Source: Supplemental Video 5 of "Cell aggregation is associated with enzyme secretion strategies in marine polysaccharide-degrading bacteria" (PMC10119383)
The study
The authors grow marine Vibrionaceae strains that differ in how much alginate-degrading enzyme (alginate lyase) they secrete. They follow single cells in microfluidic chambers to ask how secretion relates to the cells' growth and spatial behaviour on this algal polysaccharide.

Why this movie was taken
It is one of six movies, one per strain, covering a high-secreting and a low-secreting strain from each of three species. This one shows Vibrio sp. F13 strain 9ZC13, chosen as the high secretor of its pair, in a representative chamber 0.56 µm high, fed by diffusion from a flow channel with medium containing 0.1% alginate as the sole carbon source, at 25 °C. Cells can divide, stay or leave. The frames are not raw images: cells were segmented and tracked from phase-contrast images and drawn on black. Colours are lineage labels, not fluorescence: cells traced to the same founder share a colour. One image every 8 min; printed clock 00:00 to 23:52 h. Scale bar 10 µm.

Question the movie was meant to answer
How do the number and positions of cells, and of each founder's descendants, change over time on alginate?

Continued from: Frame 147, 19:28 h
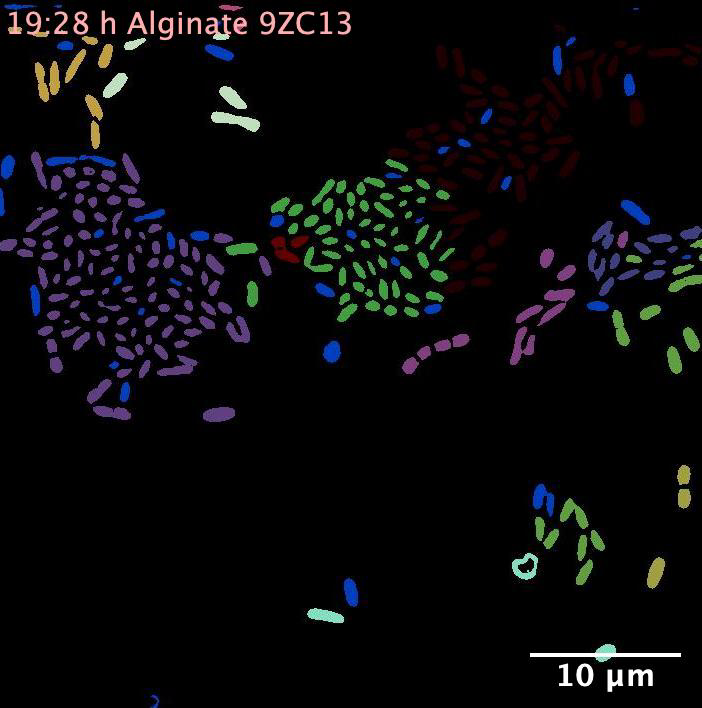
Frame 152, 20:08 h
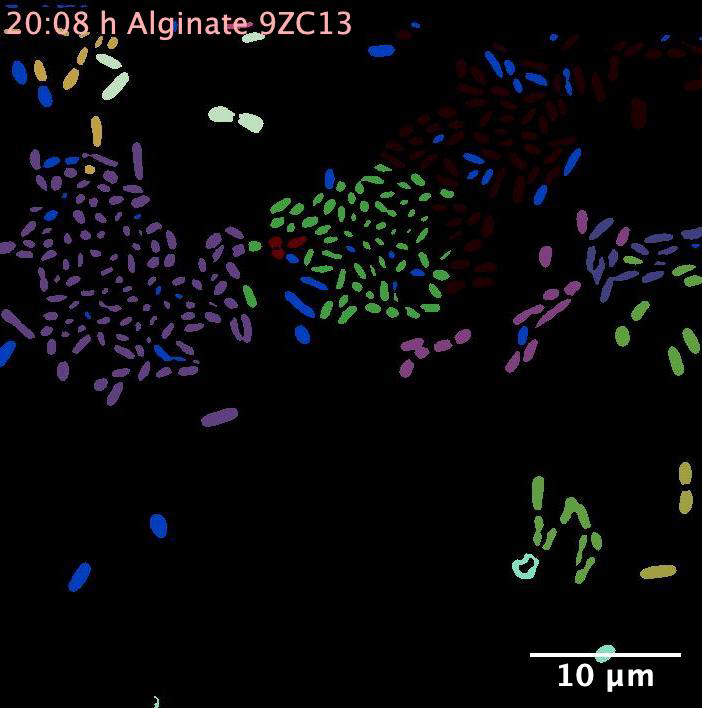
Cells keep completing their cycle outside and along the big clusters, but many then leave, so local division adds little to local numbers. A long cell beside the left cluster's upper rim divides by 20:00 h, and both daughters are gone by 20:08 h. The dumbbell-shaped pale-labelled cell divides by 19:36 h, yet its group is back to two by 20:00 h. Newly divided cells on the left cluster's lower rim also leave.

The daughters in the empty lower area grew there but did not settle: one leaves by 19:36 h, the other by 19:44 h. A cell then pivots near a new spot about 14 µm away.

Between 19:52 and 20:00 h, an opening appears in the left cluster's side facing the gap, as some cells shift or leave. This strengthens departure as a contributor to the clusters' slow net gain, without excluding nutrient or oxygen shortage.

The lower-right family mostly stays and lengthens without a clear new division, while the cell below the left cluster grows from about 2.4 to 2.7 µm.

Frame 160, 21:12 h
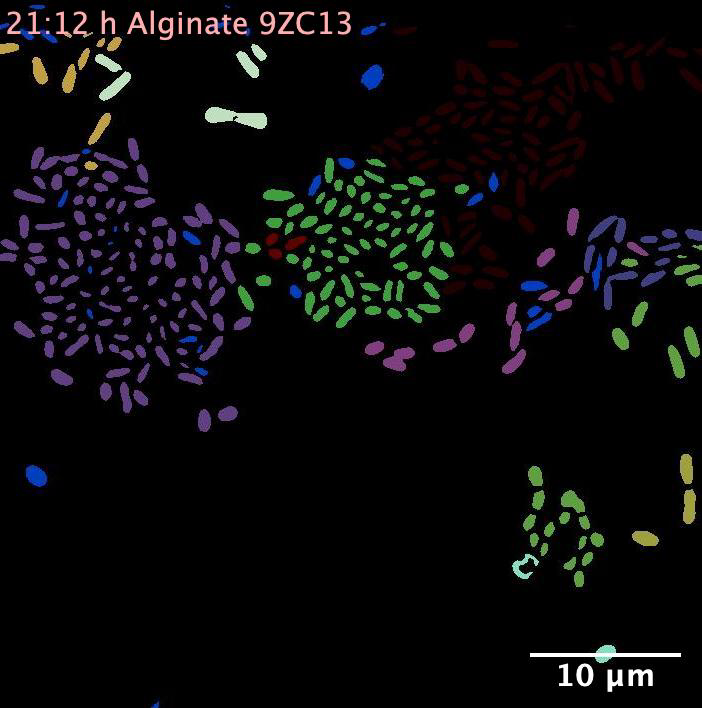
The sparse lower-right family completes another round of division, and its daughters stay. It goes from about eight cells to about fourteen, with several divisions resolved by 20:32 h. This comes nearly three hours after the previous round, against two to two and a half before. The daughters, many only about 1 µm long, now resemble cells inside the big clusters. Scarcer oligomers among more neighbours could explain both changes, although merged segmentation may have hidden earlier divisions.

Other outlying and rim cells also divide. The cell below the left cluster has split by 20:32 h and both daughters remain, as do those of a long cell on that cluster's upper rim by 20:40 h. A lone right-edge cell divides by 20:56 h, and one daughter is gone by 21:04 h. The big clusters still add cells slowly, each by under a tenth.

Motile cells keep passing through: the long cells beside the central cluster's lower rim are gone by 20:32 h, as are both from the empty area. The left cluster's opening largely refills by 21:04 h, so its loss was temporary.

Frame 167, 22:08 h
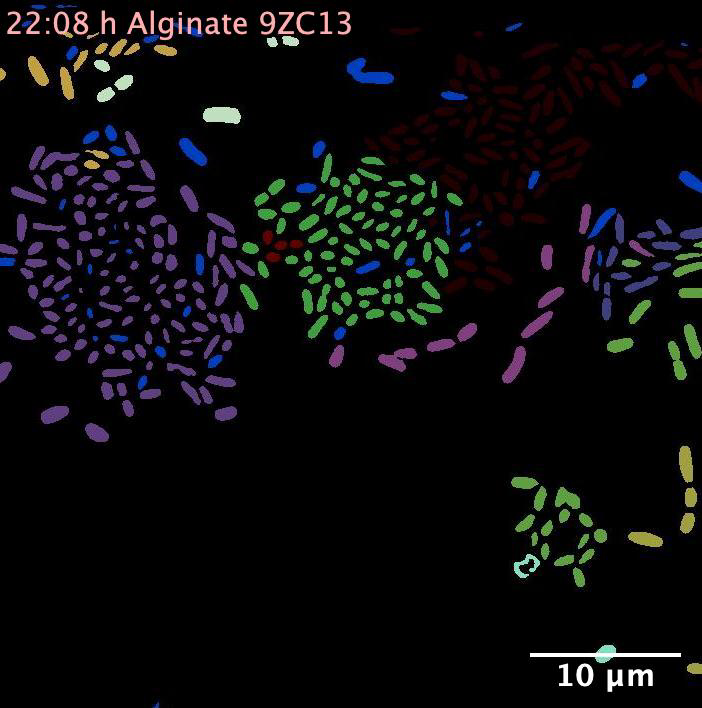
Outlying cells keep growing and dividing, but many of the daughters leave, so the population still turns over more than it builds up. The dumbbell-shaped pale-labelled cell separates and one half is gone by 21:36 h, while the other stays. Several magenta-labelled cells depart between 21:36 and 21:52 h, leaving mostly long, spaced cells. Below the left cluster, one of the two daughters I said had remained is gone by 21:52 h. A rim cell moves about 2.5 µm outward by 21:36 h and stays there.

The newly shortened right-edge cell lengthens from about 1.7 to 2.2 µm, and one of its neighbours divides, so oligomer remains available without crowding. The lower-right family holds near fourteen between division rounds. Some of its outer cells lengthen while inner ones hardly change, which would fit local depletion beginning in a small group, though segmentation limits this comparison. The big clusters change little overall, although a central-cluster cell facing the gap divides by 21:52 h.

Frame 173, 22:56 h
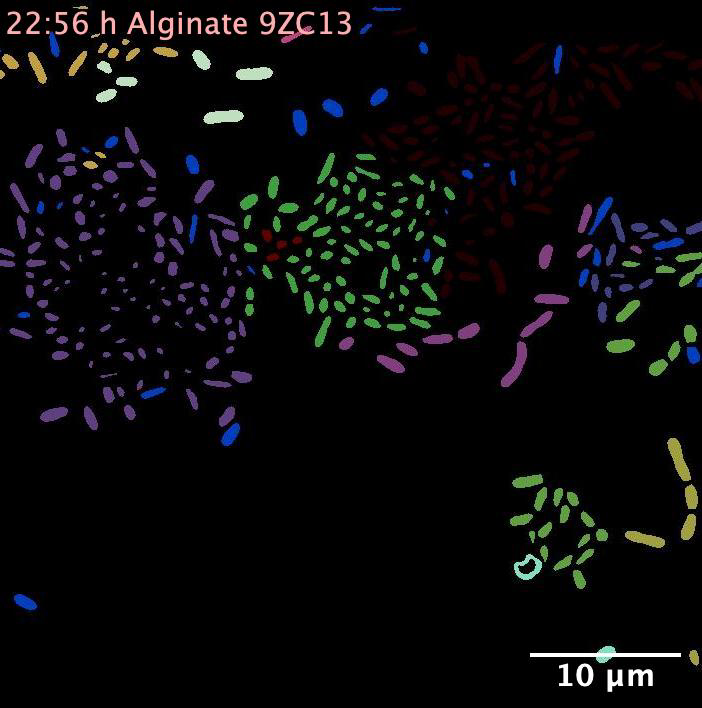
Outlying cells are still converting alginate into growth. Between the lower-right family and the right edge, one cell lengthens from about 2.3 to 2.9 µm and its neighbour from about 2.3 to 2.6 µm, while a long magenta-labelled cell also extends. The central family's long cell facing the gap constricts and divides by 22:56 h, so rim cells remain fed too. The lower-right family shows little growth, which still fits local depletion.

Motile cells keep visiting. Several full-length cells collect above the clusters from 22:40 h, two stop briefly below the central cluster, and one reaches the empty lower area by 22:48 h. Inside the central cluster a small opening appears by 22:16 h, and a nearly 2 µm cell later swings upright within it, so inner cells are not all short or tightly held.

The left cluster's interior seems to lose many cells between 22:48 and 22:56 h, but the clustered cells all thin together, so missed segmentation is likelier than mass dispersal; real departures cannot be excluded.

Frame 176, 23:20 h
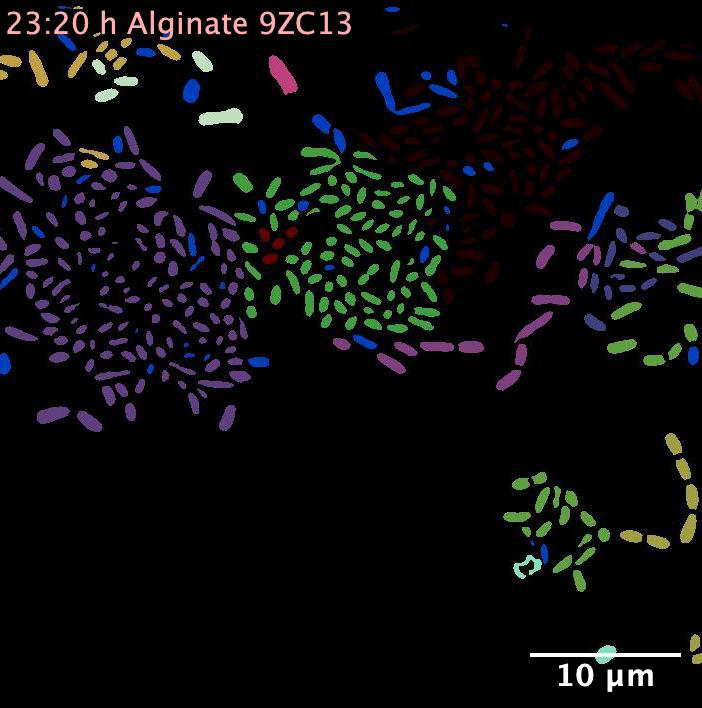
Outlying cells are completing another round of division, and this time many daughters stay, so sparse cells still turn alginate into new cells late in the movie. Of the two long cells beside the lower-right family, the 2.9 µm one splits by 23:04 h and the 2.6 µm one by 23:12 h, each leaving its daughters end to end. A roughly 3 µm magenta-labelled cell divides by 23:12 h. One outer cell of the lower-right family divides at only about 2 µm, while its inner cells hardly change, which keeps local depletion plausible.

The left cluster's interior is back by 23:04 h, too fast for regrowth, so its apparent loss was missed segmentation. The central opening also fills abruptly by 23:12 h, so I trust it less as a sign of cells leaving.

Exchange continues: the visitor to the empty area that had stayed for at least 8 minutes is gone by 23:04 h, and another, below the left cluster, is seen only at 23:04 h. Full-length cells, probably swimmers, gather above the central cluster, and several remain at 23:20 h.

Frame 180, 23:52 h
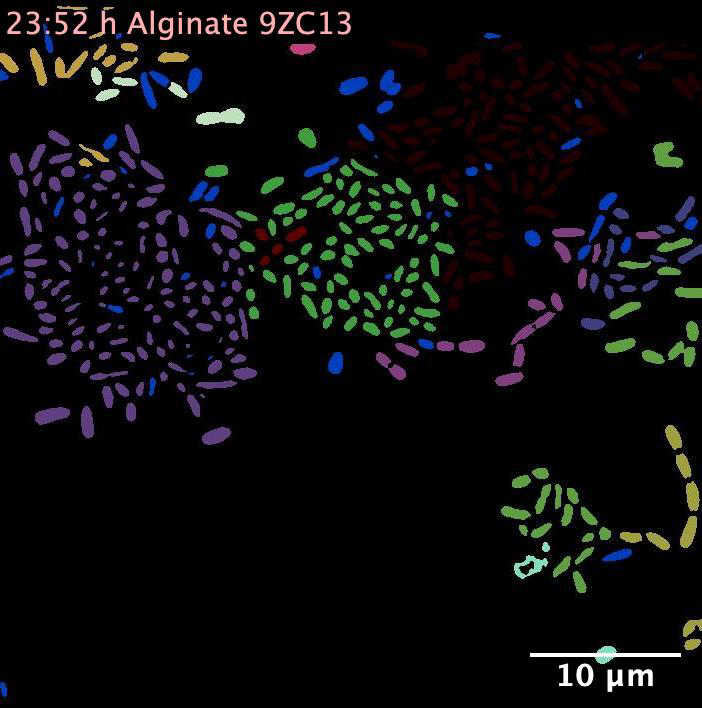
At the end of the movie, sparse cells still divide on alginate while rim cells keep detaching. At least three magenta-labelled cells near the central cluster split by 23:52 h, and the six end-to-end cells beside the lower-right family stay, some lengthening slightly. The pale-labelled dumbbell still has not separated.

Attachment at the rims remains brief. The two visitors on the central cluster's upper rim leave by 23:44 h, a neighbouring rim cell shifts about 2 µm outward, and one on the left cluster's lower rim pivots away. Several full-length cells, probably swimmers, gather at the dim upper family's edge at 23:44 h. An opening inside the central cluster persists from 23:44 to 23:52 h, possibly departures or missed cells.

The central and left clusters now hold roughly 80 and 130 cells, against about 40 and 60 at 15:36 h. Their number has doubled in eight hours, but total cell area has risen only by about 60%, so the average cell is smaller and growth has slowed rather than stopped. Departures and local shortage could both explain that slowing. Growth without crowding and frequent leaving fit a high secretor, but comparison requires the low-secreting strain.

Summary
Vibrio sp. F13 9ZC13 feeds on alginate, which alginate-degrading vibrios generally cut outside the cell with secreted lyase before importing the oligomers. About ten scattered founders were present at 00:00 h. The first divided while alone by 01:20 h, and most were growing by 03:04 h. Daughters that stayed built loose families with gaps between cells. The left and central families roughly doubled every two to two and a half hours until about 13:12 h, when they held about forty and thirty cells, and neighbouring lineages met. Growth then came in bursts with pauses and slowed overall: about 60 and 40 cells at 15:36 h, 100 and 60 at 18:16 h, 130 and 80 at 23:52 h. Cells became smaller but not more crowded: each kept about 1.7 µm² of ground as the families spread. Sparse cells still divided every two to three hours. Throughout, cells left after division and probable swimmers visited briefly. Growth without crowding probably reflects enough oligomer reaching lone cells; local shortage and departure could each slow the clusters. Neither oligomers nor enzyme were imaged.

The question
Mostly answered for numbers and positions. Cell number rises from about ten to about 410, very unevenly. The left, central and dim upper families supply most cells (13:12, 17:28, 21:12 and 23:52 h), while the magenta- and slate-blue-labelled families stay small, partly through departures, and some rounded cells never visibly divide. The three large families expand and meet, yet most of the lower chamber remains nearly empty at 23:52 h despite visitors. The lower-right family shows growth away from the clusters. Lineage outcomes are less certain, because labels jump between residents and swimmers; even the left family mixes two founders. In the companion movie of the low secretor 9ZC77, about 25 cells become about 1,100, a similar fold increase, but in a nearly continuous packed layer in which cells vanish from their places several times less often. The two strains therefore differ here in staying and packing more than in total increase. With one chamber each, this cannot prove that secretion is the cause.

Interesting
1. Cells inside clusters shrink from about 1.3 µm (15:36 h) to about 1 µm (20:08 h), while many rim and sparse cells approach or exceed 2 µm. Shortage of carbon or oxygen may reduce inner-cell size. Moderate confidence in the pattern, low in the cause, since segmentation may trim crowded cells. Test: measure elongation by position in raw phase-contrast images, then supply oligomers or extra oxygen.

2. Many daughters leave soon after dividing, yet the lower-right cells stay, some end to end (17:28, 23:52 h). In Vibrio cyclitrophicus, alginate breakdown products trigger motility and dispersal from groups [PMC11493405], so a high secretor might drive its own dispersal. High confidence that cells leave, low about the trigger. Test: film at seconds-scale intervals and switch between alginate and digested alginate.

3. A rounded object near the lower edge remains apparently undivided from 00:00 to 23:52 h. It could be a dormant cell, a dead cell or debris. High confidence that it persists, low about its state. Test: viability staining, then a switch to glucose or alginate oligomers.

